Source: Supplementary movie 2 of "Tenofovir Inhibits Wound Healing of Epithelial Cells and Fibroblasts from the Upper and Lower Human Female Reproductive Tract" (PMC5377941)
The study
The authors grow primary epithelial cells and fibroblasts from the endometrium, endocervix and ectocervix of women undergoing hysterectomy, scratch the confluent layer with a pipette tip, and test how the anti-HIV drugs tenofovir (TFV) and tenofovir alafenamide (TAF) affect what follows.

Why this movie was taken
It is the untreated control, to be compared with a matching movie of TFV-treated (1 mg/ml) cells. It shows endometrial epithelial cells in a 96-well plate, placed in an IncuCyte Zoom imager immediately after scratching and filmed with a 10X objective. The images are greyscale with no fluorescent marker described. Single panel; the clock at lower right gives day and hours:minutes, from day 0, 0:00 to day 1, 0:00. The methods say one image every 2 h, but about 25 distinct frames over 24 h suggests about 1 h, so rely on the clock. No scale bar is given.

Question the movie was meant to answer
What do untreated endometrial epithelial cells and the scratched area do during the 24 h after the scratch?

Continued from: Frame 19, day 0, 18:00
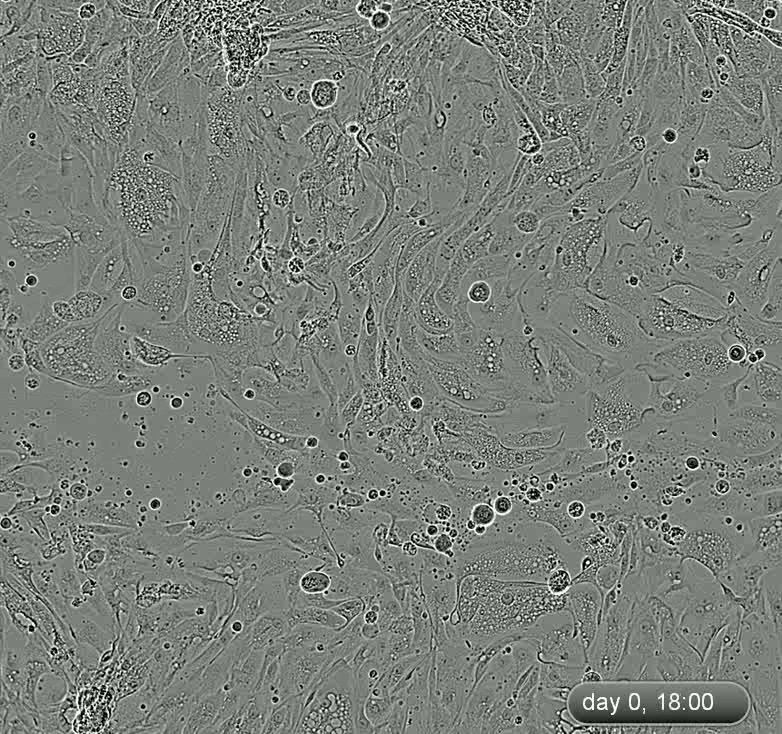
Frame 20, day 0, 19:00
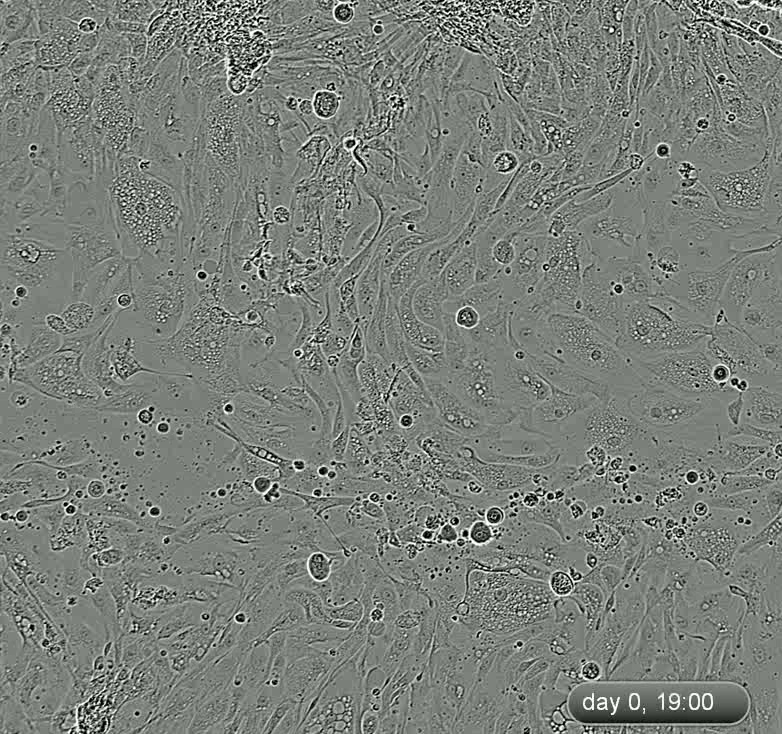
The dense sheet is still flowing diagonally, forward and along the wound toward the remaining wide gap, while debris on the floor hardly moves. Granular cells behind the bulge still outrun those far back. The crescent-shaped cell has apparently straightened, and several dark, taut borders farther along the sheet have softened as their cells spread into broad, thin shapes. Spreading is probably relieving some of the strain there.

The front is now pushing loose round cells against the opposite margin. That margin barely advances beside its large granular cell, so most of the closure there comes from the dense side. Nearby, the fan with the long trailing process has extended arms along the wound, one reaching close to an elongated cell at the dense front; contact is possible but not resolved.

In the wide gap, the lagging lobe and newly flattened opposite cells have both advanced, so only a narrow bare corridor remains. I see no clear division.

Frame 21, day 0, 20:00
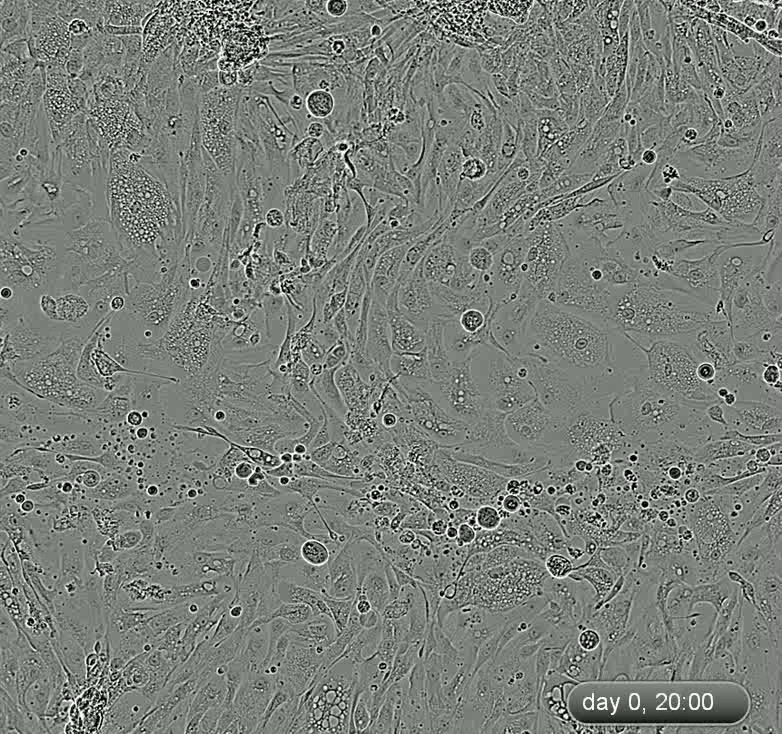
The dense epithelium is still moving diagonally, now spreading out as it runs into the opposite margin. With the whole-field drift removed, granular cells just behind the front move forward and toward the wider gap, as do the vacuole-bearing elongated cell and its companions at the edge. A large round cell resting on the sheet slips the other way along the wound, confirming that it is a poor tracer.

Strain seems to be easing. A granular cell behind the front has flattened into a broad disc around its nucleus, and a curved one has apparently shortened to an oval. Across the wound, the big granular cell has lost much of its sharp, dark rim and spread, perhaps as tension there relaxes.

Opposite the bulge, loose round cells are squeezed sideways along the seam, and no continuous bare strip is visible, though contact or overlap between the margins is unresolved. In the wide gap, a narrower, debris-strewn corridor persists. I see no clear division.

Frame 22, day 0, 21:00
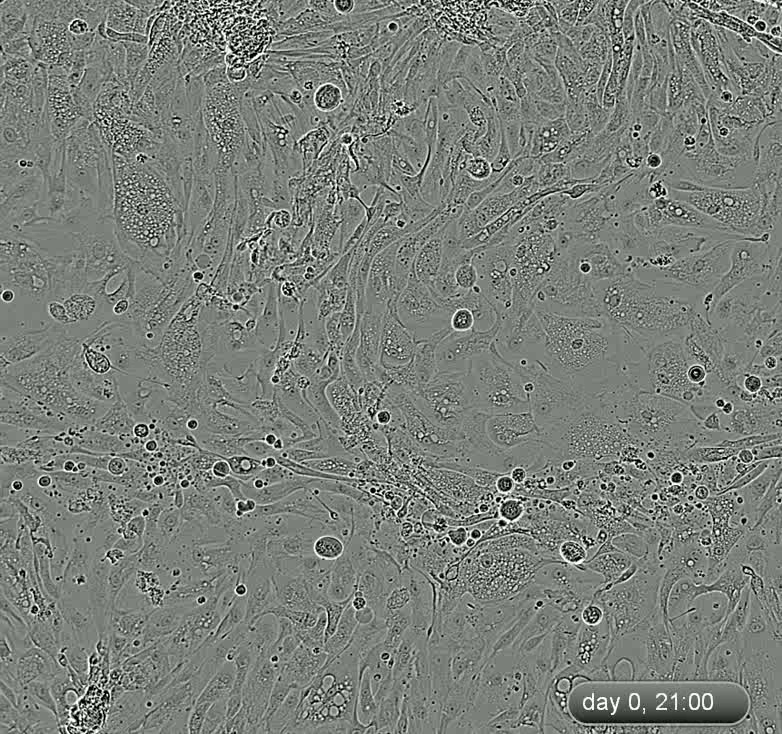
The dense epithelium is still moving, but opposite the bulge it now slides mainly along the wound. After allowing for field drift, granular cells behind the front shift toward the wider gap with little forward gain. That fits a sheet meeting resistance at the seam while open floor remains farther along.

One granular front cell has developed straight, parallel lines across it, probably from shear: folds, aligned processes or actin bundles are all possible. Long, thin cells now lie along the seam, and a smooth process has appeared among the loose round cells, whose row has broken up. Cells are therefore filling the seam, though I can't resolve whether opposing cells have formed junctions or overlap. Across it, the large granular cell stays broad beneath an arched border.

In the lagging lobe, a dark, branched cell has apparently contracted into a compact oval, with thin fibres still beside it. Lost adhesion or mitotic rounding could explain this; no daughter cells are visible. The wider gap is still strewn with debris, but spreading cells leave little clearly bare floor.

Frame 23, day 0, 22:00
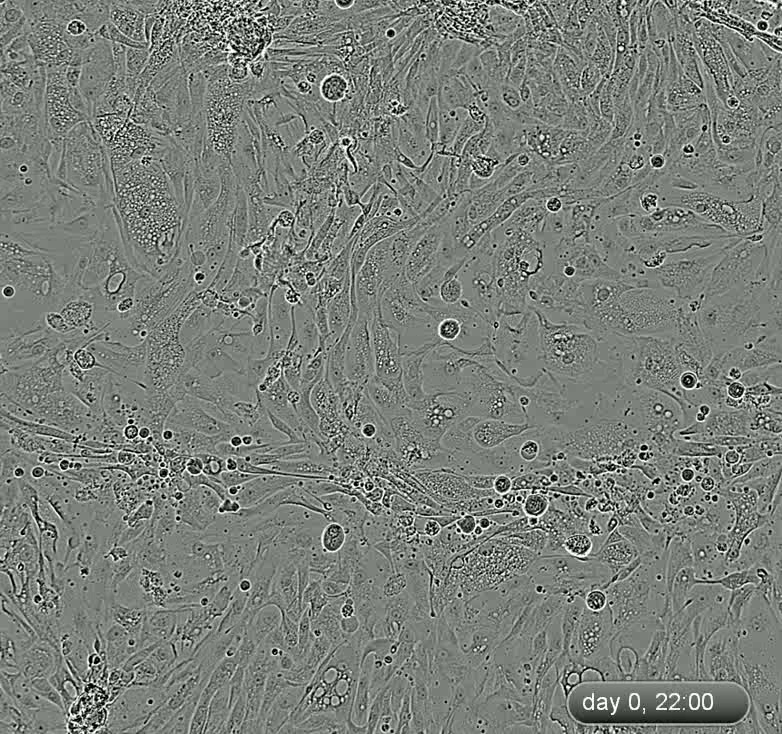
The two epithelial sheets are still being pressed together and are now remodelling into a shared seam. After allowing for field drift, granular cells just behind the dense front again shift forward as well as along the wound, so the sideways slide an hour ago was not the end of its advance. Long, thin cells now line up along more of the seam, including the formerly wider gap, as cells meeting sideways shear and resistance might. I see no clearly bare corridor, but debris hides whether the margins have formed junctions or overlap.

Strain has not simply faded: one flattened, granular cell has narrowed into a sharp corner, with new curved borders beside it, and another has become a teardrop with a tapered tail. Across the seam, a cell that arched over a smooth space now appears as a spindle with a long process, probably by contraction.

The compact oval in the lagging lobe has become smaller and rounder, without visible daughters; lost adhesion now looks likelier than mitosis.

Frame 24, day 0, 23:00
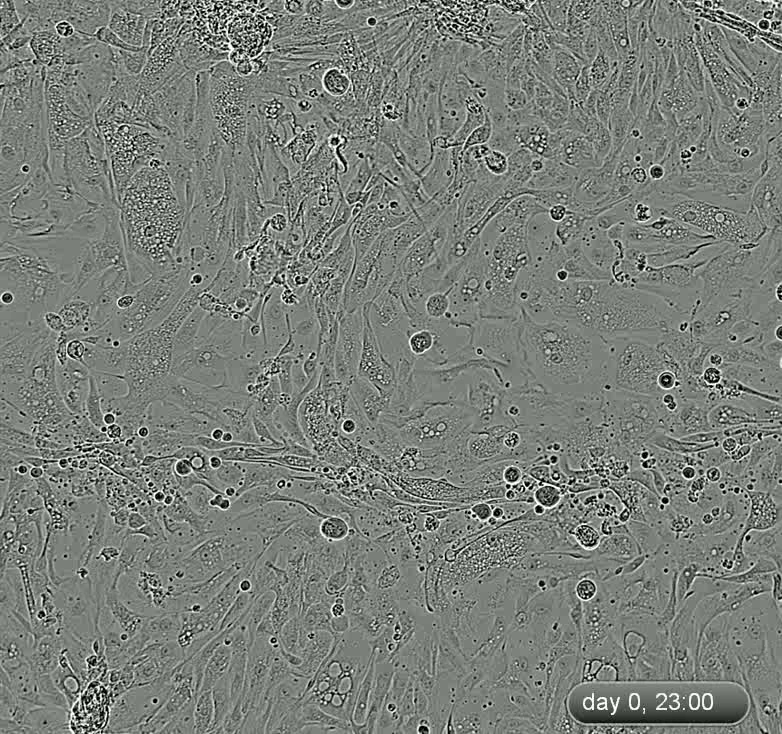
The wound is now mostly a seam under shear, as the dense epithelium keeps sliding along it while the opposite margin stays nearly still. After allowing for field drift, granular cells behind the front move toward the formerly wider gap, with forward gain uneven. Loose round cells caught in the seam slip the other way, so motion changes sharply across this contact zone. Long, thin cells now form a more continuous bundle there, and slender processes arch around trapped debris, though I can't tell whether opposing cells share junctions or overlap.

Tension is shifting between cells. The sharp-cornered granular cell has respread as a broad polygon, and the teardrop has lost its tail and become oval, while a thick, branched ridge now crosses the neighbouring smooth area, probably a contracted cell or fold. Farther along the seam, an elongated granular cell has gathered into a compact body with a narrow tail, consistent with contraction and slow rear release. I see no clear division.

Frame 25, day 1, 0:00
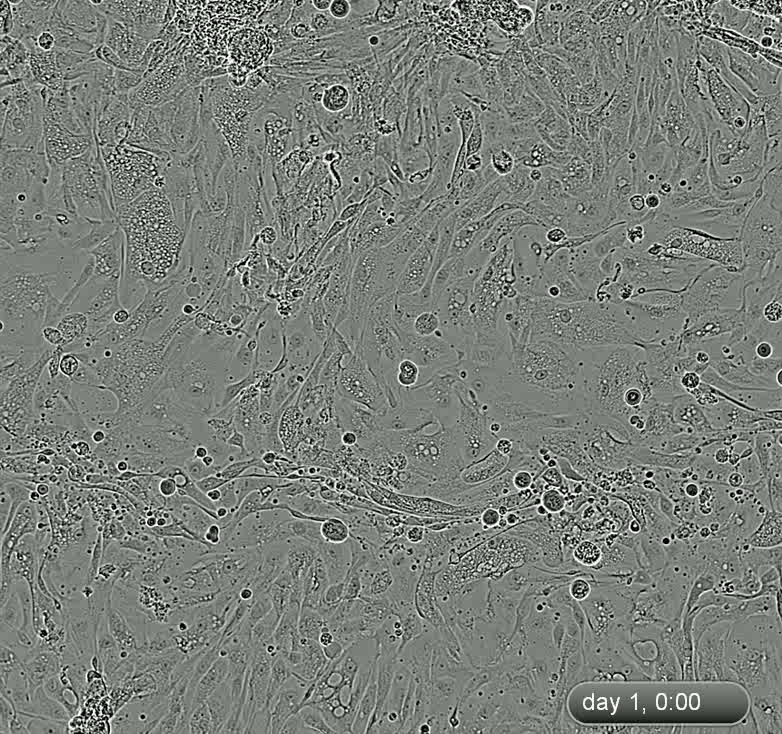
By 24 h the untreated epithelium has covered essentially all the visible wound floor, but it has not settled. Once field drift is removed, using the dense clumps at the back of the layer that had kept their place on the floor, forward advance has almost stopped in near and far rows alike. Sideways flow has not: granular cells near the seam still slide along it, about two to three times as far as cells many rows back. The sheet therefore still shears internally, probably because resistance at the seam blocks its forward path but not its sliding.

Cells are still exchanging tension: the branched ridge has largely flattened away, while an oval granular cell near the seam has gained a sharp, smooth outline. Opposite, a tailed granular cell has apparently withdrawn its tail and broadened. One large round cell on the sheet looks two-lobed, which could be division, blebbing or overlap.

With no clear division seen throughout, migration and spreading best explain this closure, the baseline for TFV. In similar primary endometrial cultures, closure in the first 24 h is also thought not to depend on proliferation (PMC8636475). Whether a sealed barrier has formed remains unknown, because debris obscures the seam and no junction marker is present.

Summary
Primary endometrial epithelial cells re-cover a bare surface by crawling and spreading while staying joined to their neighbours. In other epithelia, Rac- and Arp2/3-driven lamellipodia and junctional pulling power this; here no marker shows these molecules. At 0:00 the sheet had a ragged margin and the floor held only scattered loose cells. By 2:00 both margins were advancing, and from 3:00 to 7:00 motion spread many rows back, with front cells leading and followers flattening. By 9:00 about half of the gap remained, and by 14:00 about a quarter. Between 13:00 and 18:00 front cells stretched, rounded, respread and released neighbours locally, yet the sheet stayed together. By 17:00 the dense sheet had also begun to flow along the wound. By 20:00 the margins had come together opposite the bulge; by 22:00 I saw no clearly bare corridor. Through 24:00 cells kept sliding and reshaping along a seam of long, thin cells and debris, while forward advance almost stopped.

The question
Untreated cells close the scratch within 24 h, from both sides and mostly as connected sheets, with the dense margin contributing somewhat more of the visible advance. The movie answers this clearly for coverage: the wide gap at 0:00 is much narrower at 9:00 and 14:00, is largely filled at 20:00 and has no clear bare floor at 24:00. It answers mechanism only partly. Broader cells and advancing fronts favour migration and spreading, as does work on similar primary cultures (PMC8636475), but hourly, unlabelled frames could miss divisions. It does not show whether barrier function returned, because the seam is obscured and junctions are unmarked. One field gives no measure of variability, and this control alone says nothing about TFV.

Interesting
First, the dense sheet slides along the wound, starting by 17:00 while part of the floor is still open and continuing after the margins meet, when long, thin cells align at the seam (20:00 to 24:00). The opposite sheet does not share this slide. The flow could be drawn toward the remaining open floor, and the aligned cells could reflect shear between opposing sheets, or stromal cells collecting there. I am confident of the motion, not of its cause. Velocity mapping with cytokeratin, vimentin and E-cadherin staining would help.

Second, some large cells are packed with granules or vesicles, and one well behind the opposite margin has big clear vacuoles at 20:00 and 24:00. They could hold secretory material, lipid or stress vacuoles. Their presence is clear, their contents unknown; lipid, glycogen and lysosome dyes plus a senescence assay would separate these.

Third, loose cells sometimes spread briefly, then round up, and the fronts sweep many into the seam. They could delay junction formation. I am fairly sure of the sweeping but only guess at the effect. Washing wells after scratching, then comparing viability staining, ZO-1 continuity and dye leakage, would test it.

